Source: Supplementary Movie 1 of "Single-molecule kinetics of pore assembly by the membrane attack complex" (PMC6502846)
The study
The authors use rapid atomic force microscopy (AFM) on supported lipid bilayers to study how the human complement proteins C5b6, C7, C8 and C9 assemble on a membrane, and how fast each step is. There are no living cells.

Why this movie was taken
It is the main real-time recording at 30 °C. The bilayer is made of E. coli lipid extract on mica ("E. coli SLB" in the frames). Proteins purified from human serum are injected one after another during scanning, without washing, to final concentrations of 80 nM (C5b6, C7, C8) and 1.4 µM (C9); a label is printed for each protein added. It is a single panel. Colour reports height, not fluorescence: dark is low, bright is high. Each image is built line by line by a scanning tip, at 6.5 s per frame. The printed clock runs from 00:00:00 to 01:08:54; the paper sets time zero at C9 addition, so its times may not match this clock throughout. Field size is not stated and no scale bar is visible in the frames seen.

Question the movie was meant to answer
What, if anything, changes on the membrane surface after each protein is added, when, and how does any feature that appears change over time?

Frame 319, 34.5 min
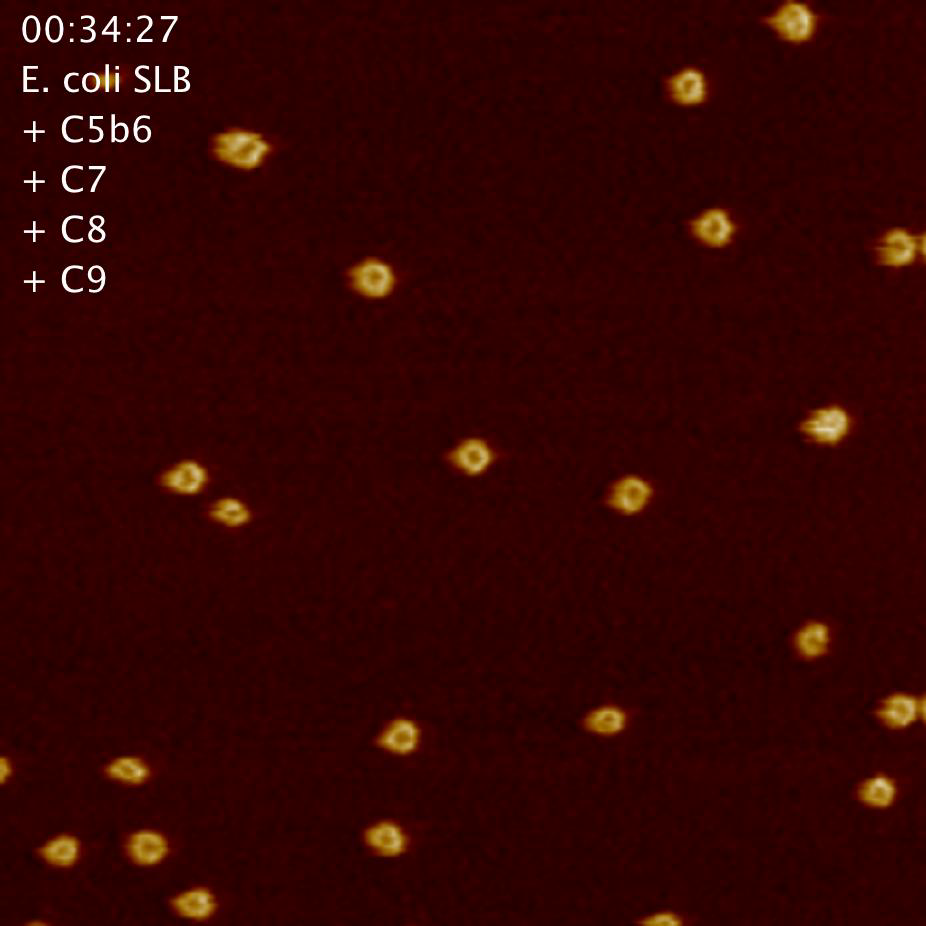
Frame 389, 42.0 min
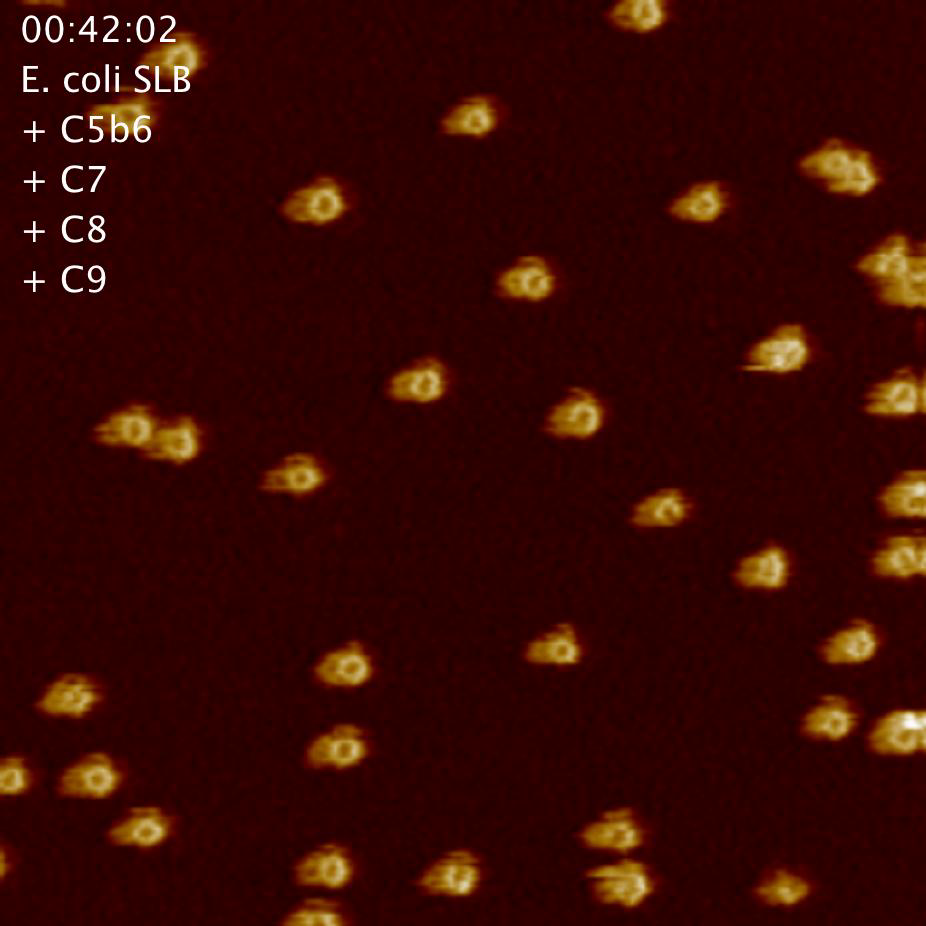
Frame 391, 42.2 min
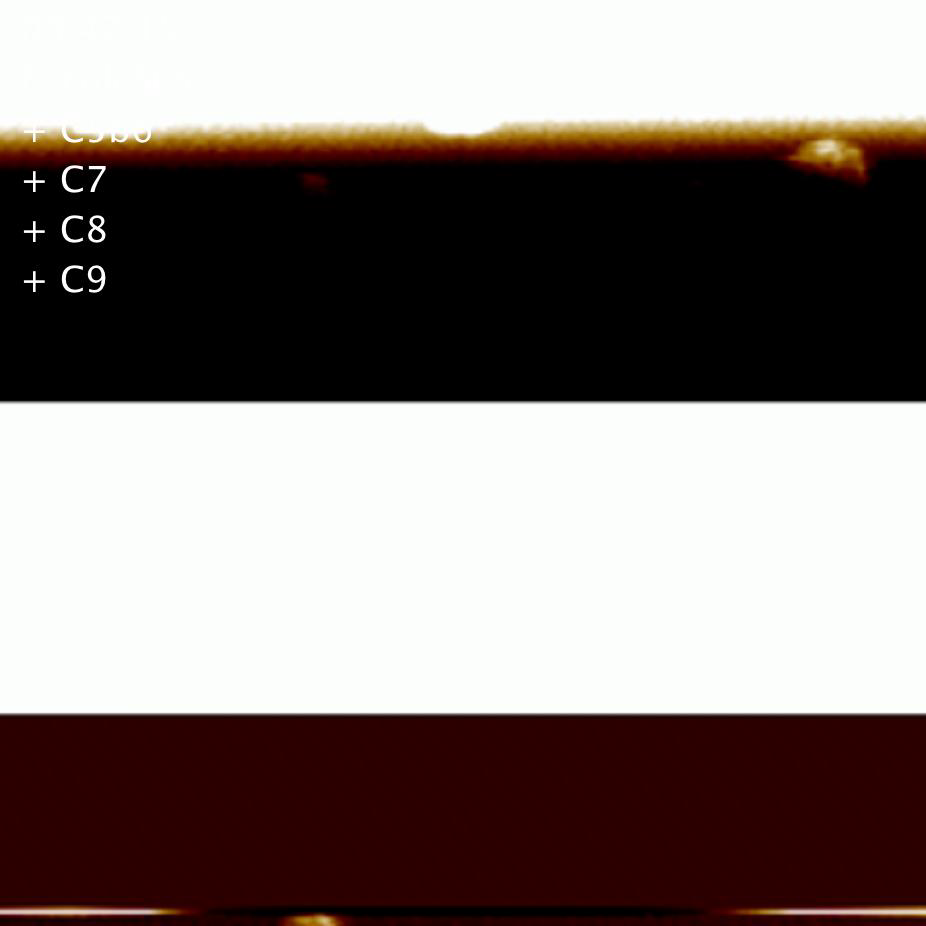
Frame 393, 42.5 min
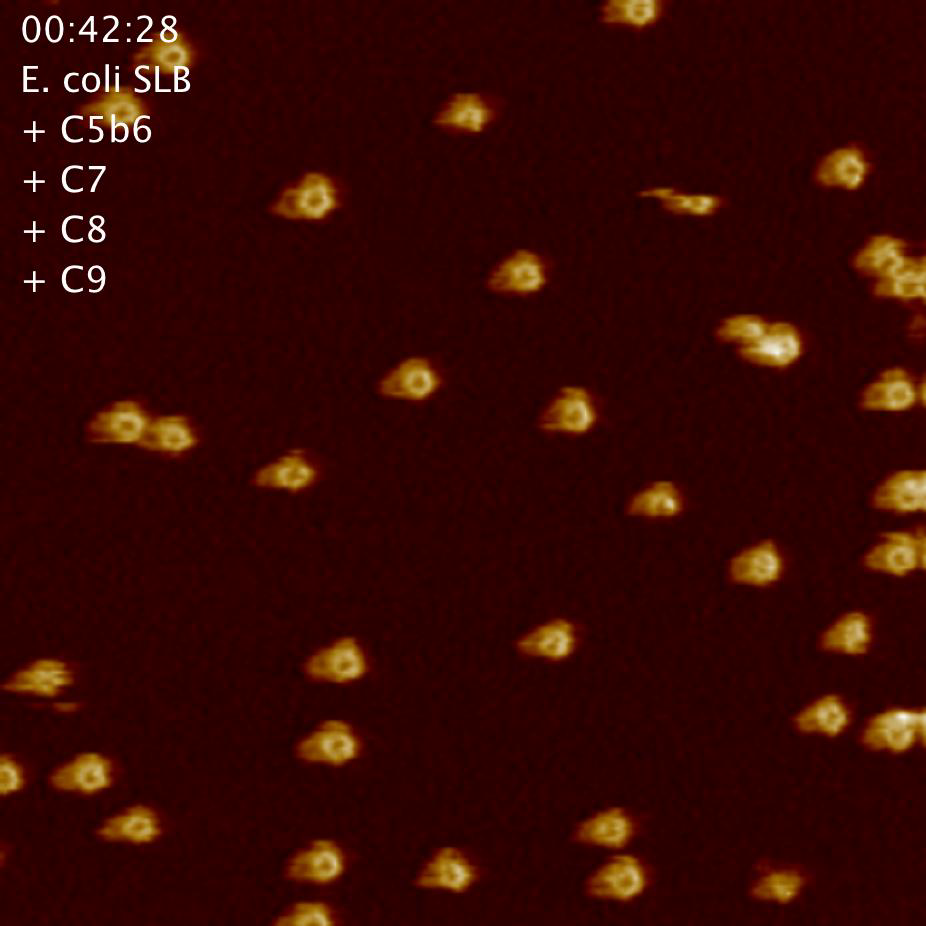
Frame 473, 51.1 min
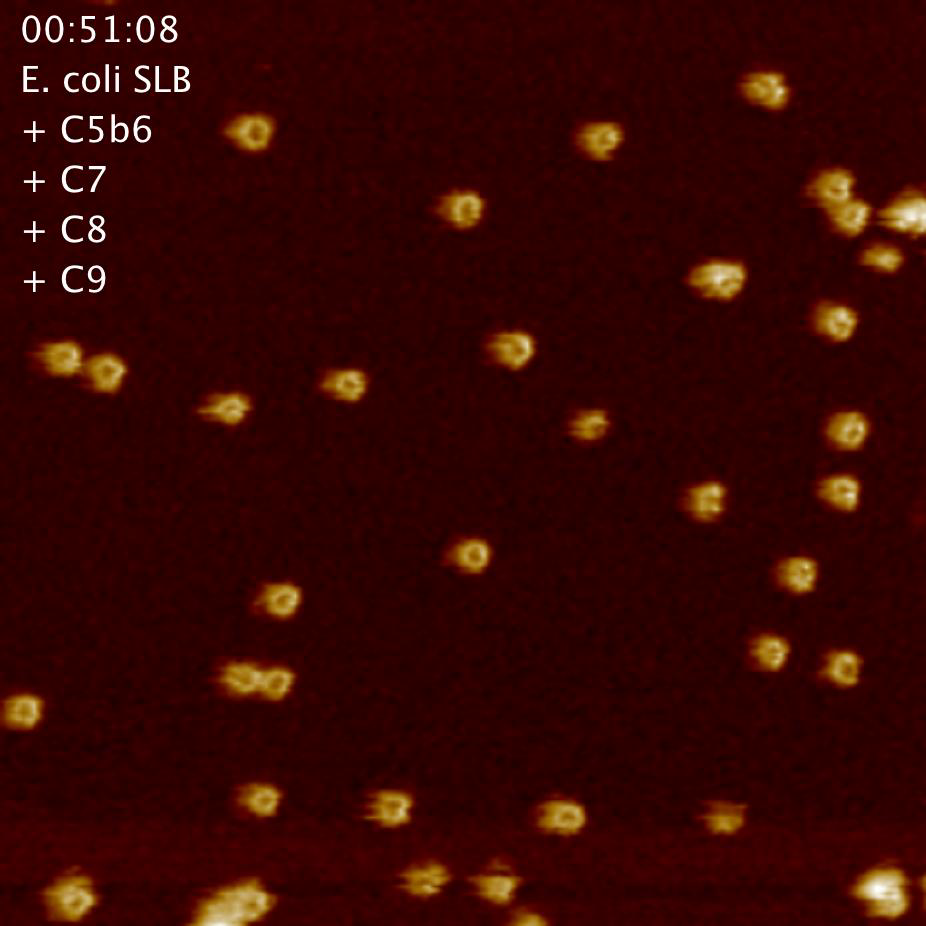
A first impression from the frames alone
Pores form a dense, nearly straight column along the scan boundary. Seen: five or six rings at 45.2 min line up within about one ring width over roughly half the field height, parallel to the slow scan axis. The column was first seen against the right edge at about 39 min and then drifted inward, and it is denser than the continuously scanned interior. Inference: the tip may sweep mobile precursors or pores out of the scanned area so they collect at its border, or scanning may suppress assembly inside it. A mica step or lipid boundary that pins pores could also make a line. If the scan effect is real, pore counts and rates from a scanned patch would be biased.

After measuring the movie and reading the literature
Pore column at scan edge: drift, probably chance
A line of immune pores at the edge of one atomic force microscope movie is made of six pores already present outside the picture that drift carried into view, and a line like it is not clearly rarer than chance, although newly uncovered membrane did hold more pores than membrane scanned throughout.

Complement builds ring-shaped pores on a bilayer while an AFM tip scans it. From about 39 to 53 minutes a line of rings stands at the right edge, and the first reader asked whether scanning had gathered pores there. No file contains a zoom-out or rotated scan, so the cause cannot be tested directly.

The rings are real. In membrane coordinates six of six column rings fall within 15 px in x, about 11 nm, over half the field height. All six were already present when the drifting edge first uncovered them, and none travelled with the edge afterwards. The column lies roughly 60-70 nm beyond the edge at C9 addition (estimate), and drift did not pause there. A ridge pushed by the tip should have moved with the border.

Is the line more than chance? At frame 417 six rings in a 40 px strip give p=0.03 for vertical strips and p=0.21 for any angle. Narrower strips give lower values at several frames, down to p=0.007 at any angle, which speaks against pure chance; but the strip was chosen after seeing it, frames are not independent, and 40 px strips at later frames are ordinary. Chance plus drift is my favoured reading, not a proof.

A weaker point survives. Newly uncovered membrane held more rings: at frame 365, 18 rings against 15 in a much larger old area, p=0.001. This fades by the end, is p=0.017-0.095 with the edge placed at C9 addition, and is not significant once the column's rings are removed; no step position is preferred.

The other movies disagree in detail. Movie 3 has a crowded band starting near the bottom scan edge at C9 addition: 14 of 29 objects in 14% of the field (also), though some are aggregates. Movie 2 is denser towards the bottom, but its best step lies inside the scanned area, which points to a gradient. So one of three movies shows a step at the scan edge. Patchy membrane could explain the rest; the paper's static samples look uneven. Tip removal of weakly held precursors is comparably plausible: the authors say early complexes move under the tip, and fast AFM disturbs binding elsewhere. On live bacteria, apparent MAC clusters proved no more than random.

The paper reports neither the line nor the contrast; Fig. 3a stops before the column and Fig. 3b counts rings in view. Since 33 of 56 of my tracks entered already formed, such counts mix arrivals with births. Either reading, drift or scan suppression, is an instrument effect, hence the artefact label.

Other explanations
1. Tip sweeps pores or precursors into a ridge at the border (about 5%). For: new strips are dense. Against: the border moved steadily and the pores did not move with it; the bottom border has no line; no ridge continues beyond the column.
2. Repeated scanning removes precursors or delays pores inside the patch (about 40% as a contributor to the density contrast; it can coexist with chance alignment). For: Movie 3 has a strong step near the C9-time edge: 14 of 29 objects below it in 14% of the field, step gain 10.0 at the edge against 10.6 at the best position, 0 of 2,000 simulations as large; frame 13 p=0.01; small objects alone 9 of 22. Authors say C5b6 yields to the moving tip. Against: main movie has no preferred step position (gain at most 1.7) and the contrast fades; without the column it is not significant; Movie 2's best step is at 0.72-0.84 of the height, inside the scanned area (edge at 0.90-0.91); Movie 3 includes aggregates; its step was found after looking.
3. Patchy membrane or uneven deposition (about 40% for the contrast). For: static samples look uneven (Fig. 1a; Supp. Fig. 5), Movie 2 gradient. Against: the coincidence with the scan edge in Movie 3.
4. Mica step or lipid boundary (about 5%): no height step visible at the column.
5. Spliced frames or display scaling: not indicated; most column tracks persist for 79-144 kept frames, one for 51.

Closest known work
PMC7496922 (passages opened): fast AFM tips disrupt streptavidin-biotin binding even under gentle scanning, and it cites tip suppression of SAS-6 assembly. Same: scanning can bias binding or assembly. Differs: DNA origami, no membrane pores, no density map around a scan edge.
PMC11612287 (passages opened): MACs on live E. coli show no clustering beyond random deposition though some images suggest it. Same: apparent patterns consistent with chance. Differs: cells, no scan-edge test.
PMC6502846 (source, opened): the tip can move early complexes. What is left as new: only an untested possibility that scanning depletes pores locally, and the count of pores arriving by drift.

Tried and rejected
A first drift script printed nothing, cause unknown; rerun in a check. A script for the other movies failed; the next mis-detected edge rows and used a jumping drift track in Movie 2, so its Movie 2 counts are discarded for checks. Movie 2 drift still jumps at frames 24-25, so its edge is approximate. Sliding-edge tests went against a step at the scan edge in the main movie and Movie 2, for it in Movie 3, which also shows the test can detect a step. Three literature searches for scan-edge depletion found only the DNA-origami tip study.

